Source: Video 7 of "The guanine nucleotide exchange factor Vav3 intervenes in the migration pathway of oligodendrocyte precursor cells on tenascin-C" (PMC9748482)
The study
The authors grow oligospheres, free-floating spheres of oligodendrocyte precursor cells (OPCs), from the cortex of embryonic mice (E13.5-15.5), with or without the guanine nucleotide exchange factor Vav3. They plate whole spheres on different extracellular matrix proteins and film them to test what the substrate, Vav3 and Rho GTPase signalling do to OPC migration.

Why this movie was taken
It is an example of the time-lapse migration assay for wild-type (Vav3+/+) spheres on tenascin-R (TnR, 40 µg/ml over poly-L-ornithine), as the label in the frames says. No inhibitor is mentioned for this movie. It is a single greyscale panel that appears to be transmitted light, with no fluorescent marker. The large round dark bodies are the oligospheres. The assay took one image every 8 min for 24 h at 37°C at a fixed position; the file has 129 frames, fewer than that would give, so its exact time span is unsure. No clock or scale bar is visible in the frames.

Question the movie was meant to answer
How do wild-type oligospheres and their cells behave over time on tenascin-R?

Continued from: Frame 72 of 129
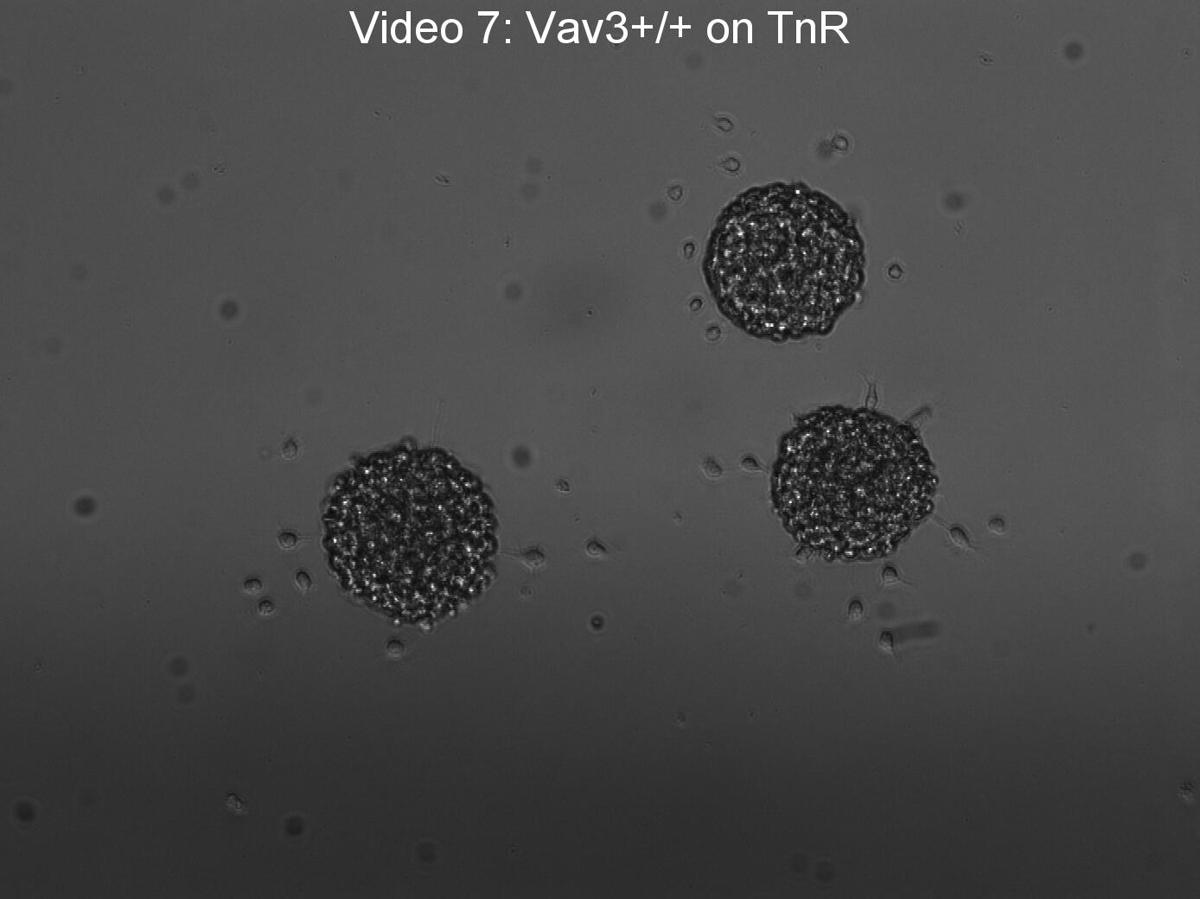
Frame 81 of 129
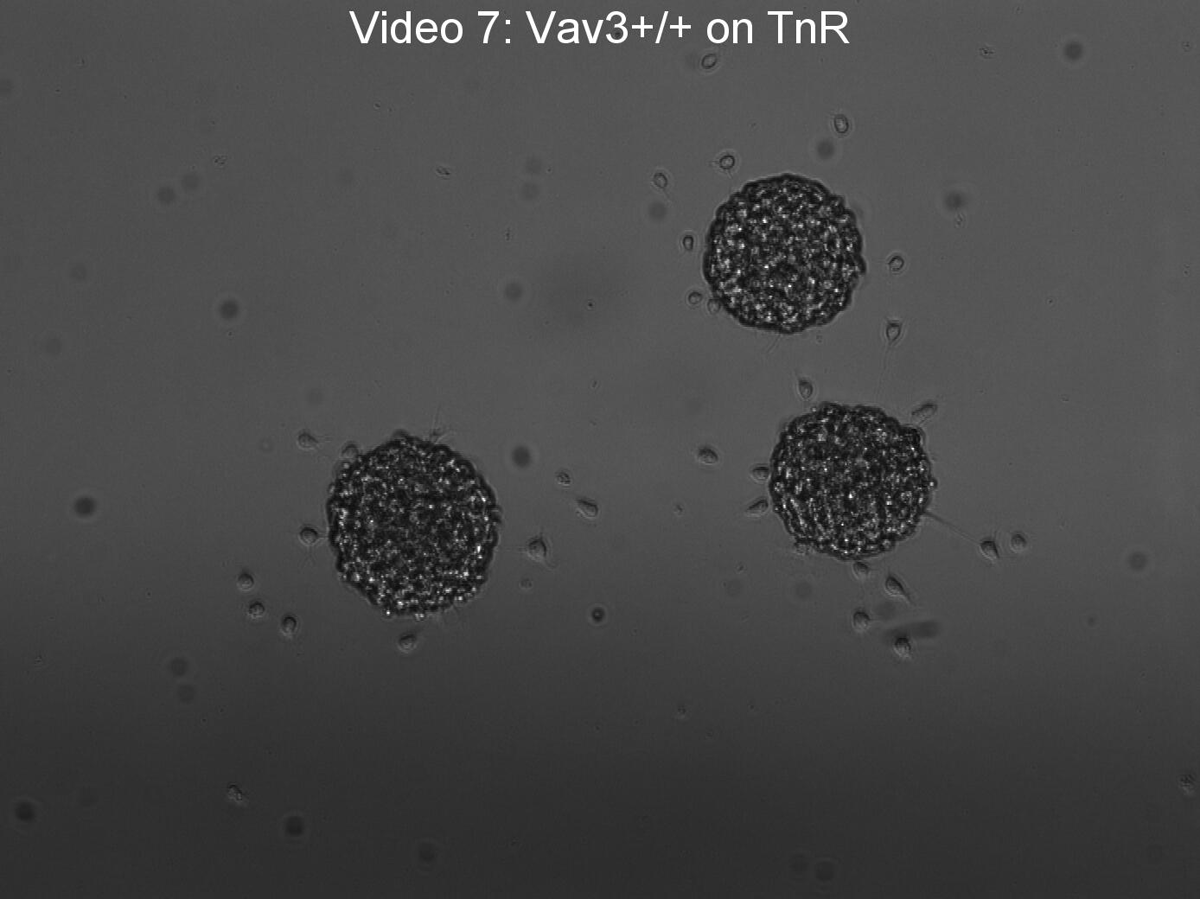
The forked protrusion on the middle sphere did become an exit. Its cell is free by frame 75, rounds up briefly, then elongates and crosses most of the gap to the upper sphere, ending with a long process trailing toward its origin. A second OPC follows the same order from the same side: process at frame 73, stretched body at 75, free cell by 77. A third exit is slow: a protrusion on the flank away from the largest sphere, present since about frame 44, fills with a soma that separates only by about frame 80. Process-first exit therefore looks repeatable on tenascin-R, probably adhesion under a leading process followed by actomyosin pulling, but its timing varies from one frame to many hours' worth of frames.

Release also reverses. The cell beside the flank facing the largest sphere settles back against the rim as another bulges out just below it, and two cells in the largest sphere's arc also move closer to the rim. Meanwhile, the upper sphere's outermost cell, which I last described as moving sideways, travels clearly outward. Retained cell-cell adhesion or repolarization could cause the returns; attraction between spheres can't be inferred from one crossing. The spheres remain compact, so rim cells are shed without dispersing the core.

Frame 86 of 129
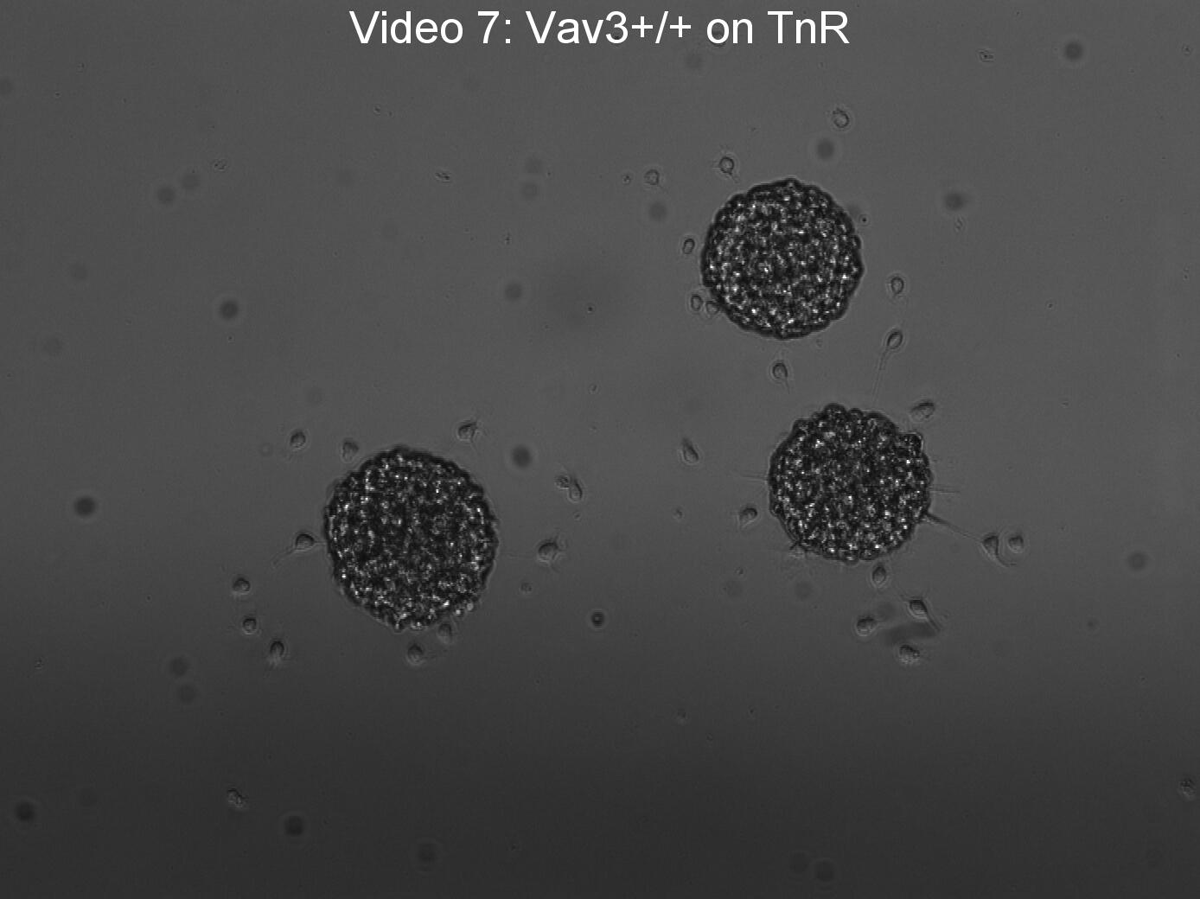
Emigration and return are both under way, and one rim OPC rejoins its sphere while its neighbour leaves. On the middle sphere's flank facing the largest, the cell that had settled back is no longer distinct from the rim by frame 84, probably reincorporated by retained cell-cell adhesion; the cell below it pulls free. The largest sphere gives another process-first exit: fine processes on its upper flank precede a bulging soma at frame 83 and a separate, multi-process cell by 84.

Cells in the largest sphere's crowded arc, some of which had retreated, now move outward, so their returns were not a lasting barrier. The second emigrant between the two right-hand spheres nears the upper one, but the first stalls with its long process still trailing. Between the largest and middle spheres, one free cell curves back and comes to rest against a small settled body that has lain there since the first frame, before any cell left. That body may be debris or a dead cell, so the contact says nothing about repulsion between live OPCs, though it may give the cell something to grip. Individual repolarization probably explains these mixed paths better than a shared outward cue.

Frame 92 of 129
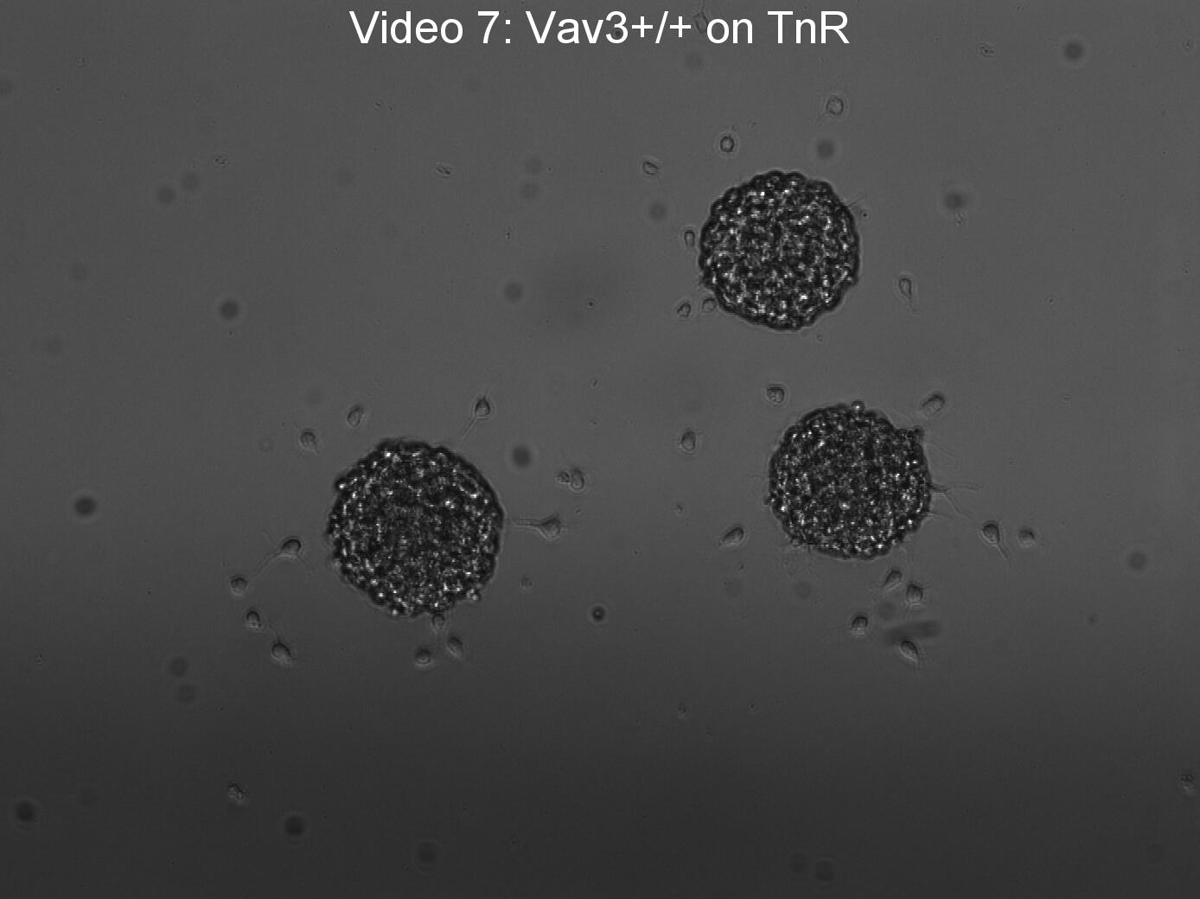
Return now competes clearly with release, especially between the two right-hand spheres. The emigrant that had stalled with a long process turns back toward the middle sphere by frame 88 and is no longer distinct from frame 89; it probably rejoined the rim, though its entry isn't resolved. Another cell, near the upper sphere at frame 86, steadily backs into the gap toward the middle one. Both reversals weaken any case for attraction to the upper sphere.

On the largest sphere, the cell facing the middle one sends a thin process to the rim by frame 90. It thickens into a taut-looking link by frame 92 without drawing the soma in, so renewed adhesion may be resisting substrate grip. Conversely, the upper-flank emigrant advances with a long process trailing to the rim, while a new cell bulges from the lower flank behind two earlier emigrants. The middle sphere's recently freed cell also elongates and moves away. The shedding is therefore continuing but partly reversible, probably reflecting a shifting balance of cell-cell adhesion, traction and polarity.

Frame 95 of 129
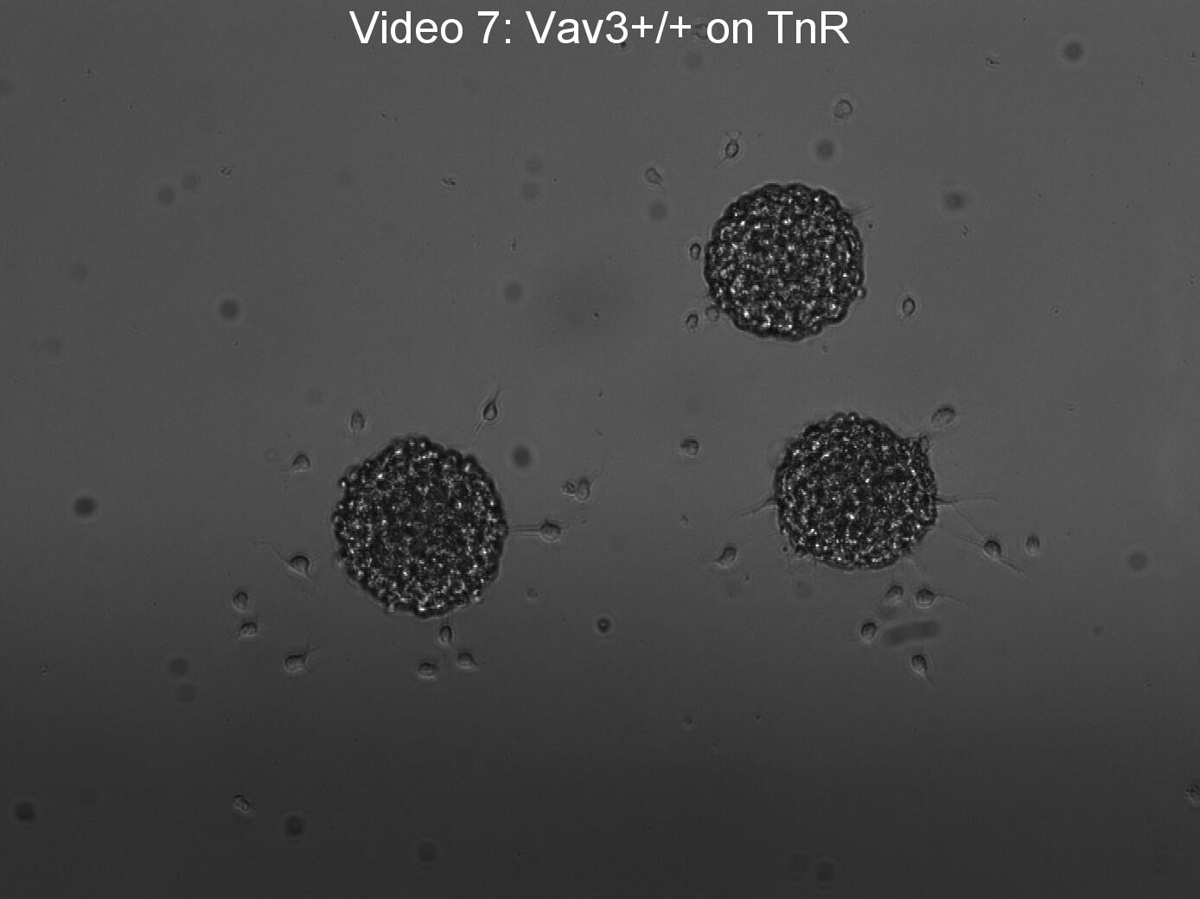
Return to the sphere is now completed by the second of the two gap-crossing OPCs. The emigrant that had backed away from the upper sphere reaches the middle one by frame 93, lies against its rim with short processes at frame 94 and is no longer distinct at 95. Renewed cell-cell adhesion probably reincorporated it, so neither cell that left here colonized the upper sphere.

Nearby, the middle sphere starts another outward probe: fine processes on the flank facing the largest sphere lengthen into a tapered bundle by frame 95, without a soma yet. The free cell below that flank moves further out.

On the largest sphere, the lower-flank cell is now separate, but the sphere itself shifts slightly away relative to settled particles, so the widening gap is not all migration. Slight rolling or uneven traction could explain this. The upper-flank emigrant elongates and advances, whereas the cell linked to the rim facing the middle sphere stays put, consistent with balanced rim adhesion and substrate grip.

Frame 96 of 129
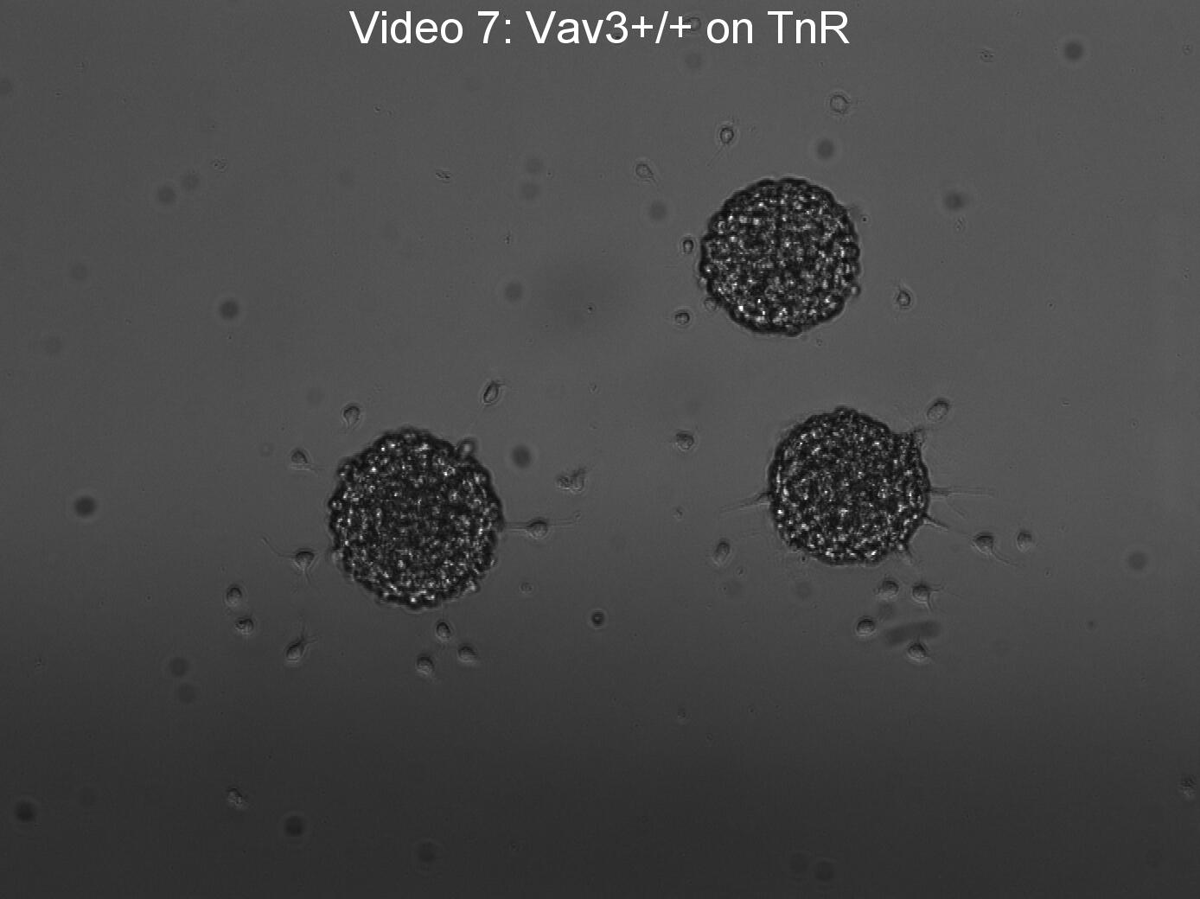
Rim protrusion and return occur together, now at neighbouring sites on the largest sphere. Behind its upper-flank emigrant, which moves further out as its trailing process fades, a rounded OPC bulges from the rim, close to where that process had pointed. It is still attached and no preceding process was clear, so this is at most the start of an exit, and only weak support for locally permissive sites. Facing the middle sphere, the linked cell moves slightly closer to the rim while its outward process lengthens. The opposing processes suggest competing traction, with rim adhesion ahead for now, not the balance I described earlier. A cell at the upper sphere's lower flank also lies against the rim, and one in the largest sphere's arc moves toward it.

The middle sphere's outward bundle persists with a broader base, and tapered protrusions sharpen on its opposite and lower flanks, perhaps early exits. The spheres jump with settled particles, mainly field displacement.

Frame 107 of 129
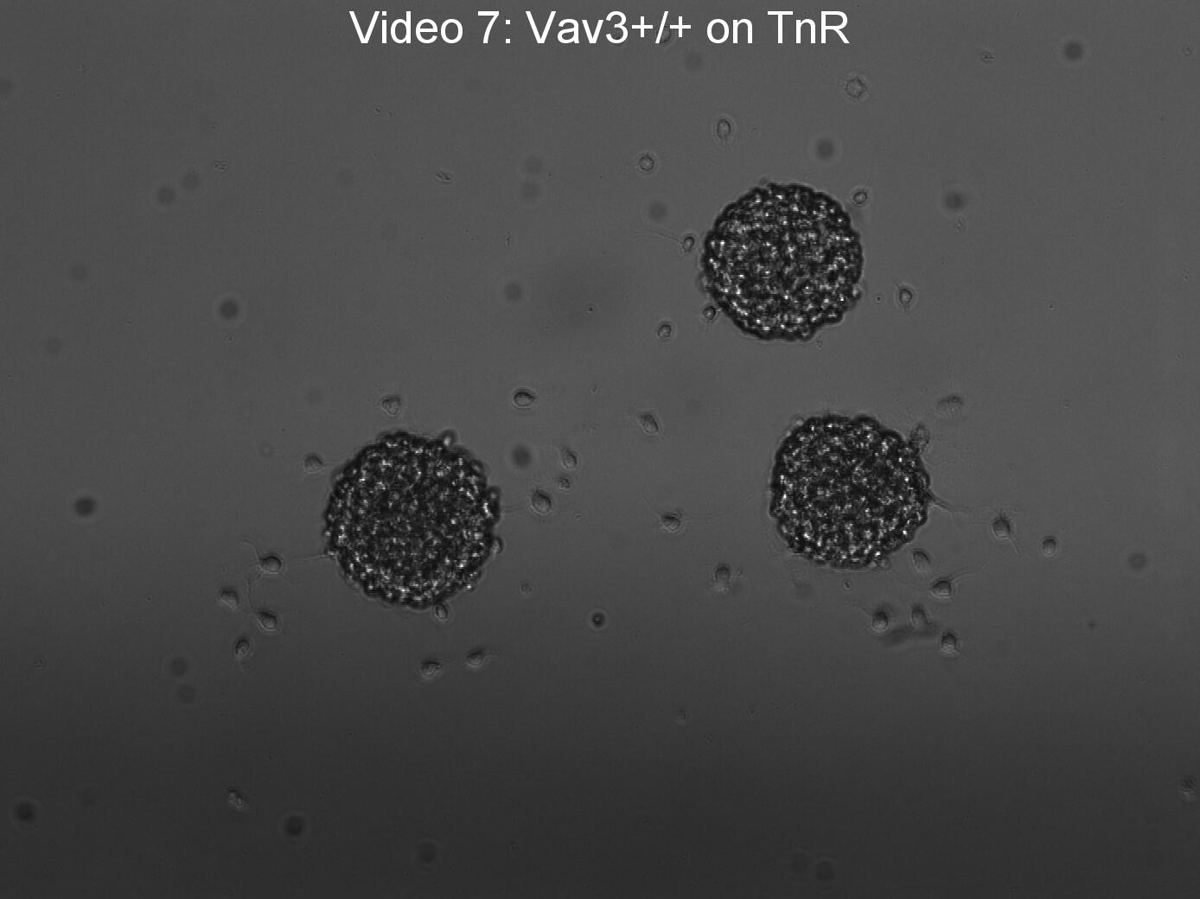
Process-first release continues, and the outward bundle I followed on the middle sphere becomes a complete exit. Its soma enters the base of the bundle by frame 98 and is free with a long leading process by 100. The cell then shortens and travels toward the largest sphere, probably as rear adhesions release after actomyosin pulling. The upper sphere repeats the order on its upper right flank: process at frame 100, stretched cell at 101, rounded free cell by 105. An additional cell below the middle sphere probably came from its lower protrusion, but the longest protrusion on its far side withdraws without a soma, so probing alone doesn't commit a cell.

Facing the middle sphere, the largest sphere's tethered cell loses its thick rim link by about frame 100 and edges outward, so the rim's advantage I inferred was temporary. Return persists elsewhere: one lower-flank cell goes back to the largest sphere's rim, while several arc cells spread outward. The sphere cores remain compact.

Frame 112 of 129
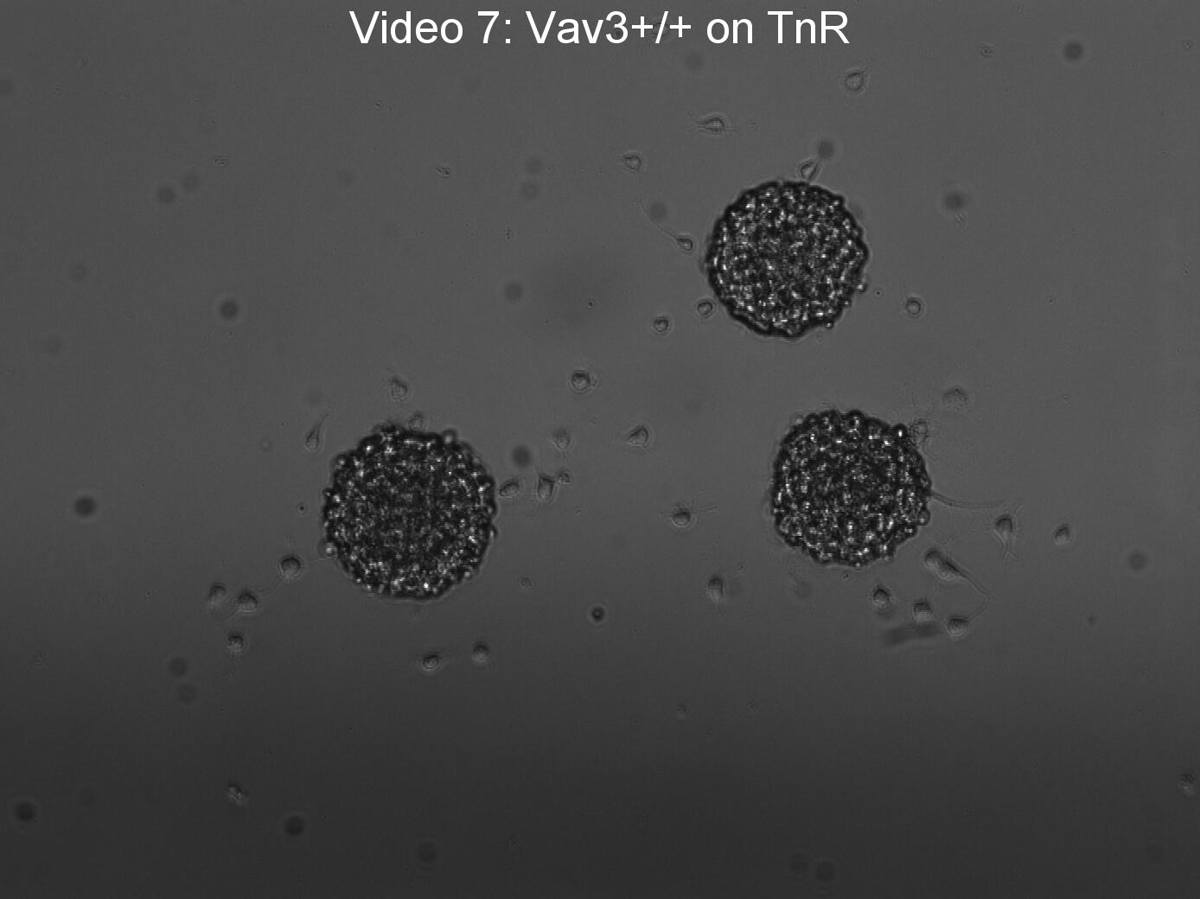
Release and return continue at neighbouring sites, and the upper sphere shows both. The OPC I described as freed from its upper right flank closes on the rim at frame 109 and is no longer distinct by frame 110, so that exit was probably brief. Nearby, processes appear on the sphere's top at frame 109 and a forked soma stands beyond the rim at 111. On the largest sphere's side facing the middle one, a bulge at frame 110 becomes an elongated cell just outside the rim by 111, at a site that has released cells before.

The largest sphere's lower-flank cell completes its return and is no longer distinct by about frame 110. Some free cells sustain travel: one above the site facing the middle sphere crosses steadily into the gap between the spheres, probably because its polarity is stable. By contrast, the emigrant heading from the middle sphere toward the largest stalls, with a process now pointing back. The middle sphere's far-side flank regrows a long protrusion with a broader base, but no soma has followed. The cores remain compact.

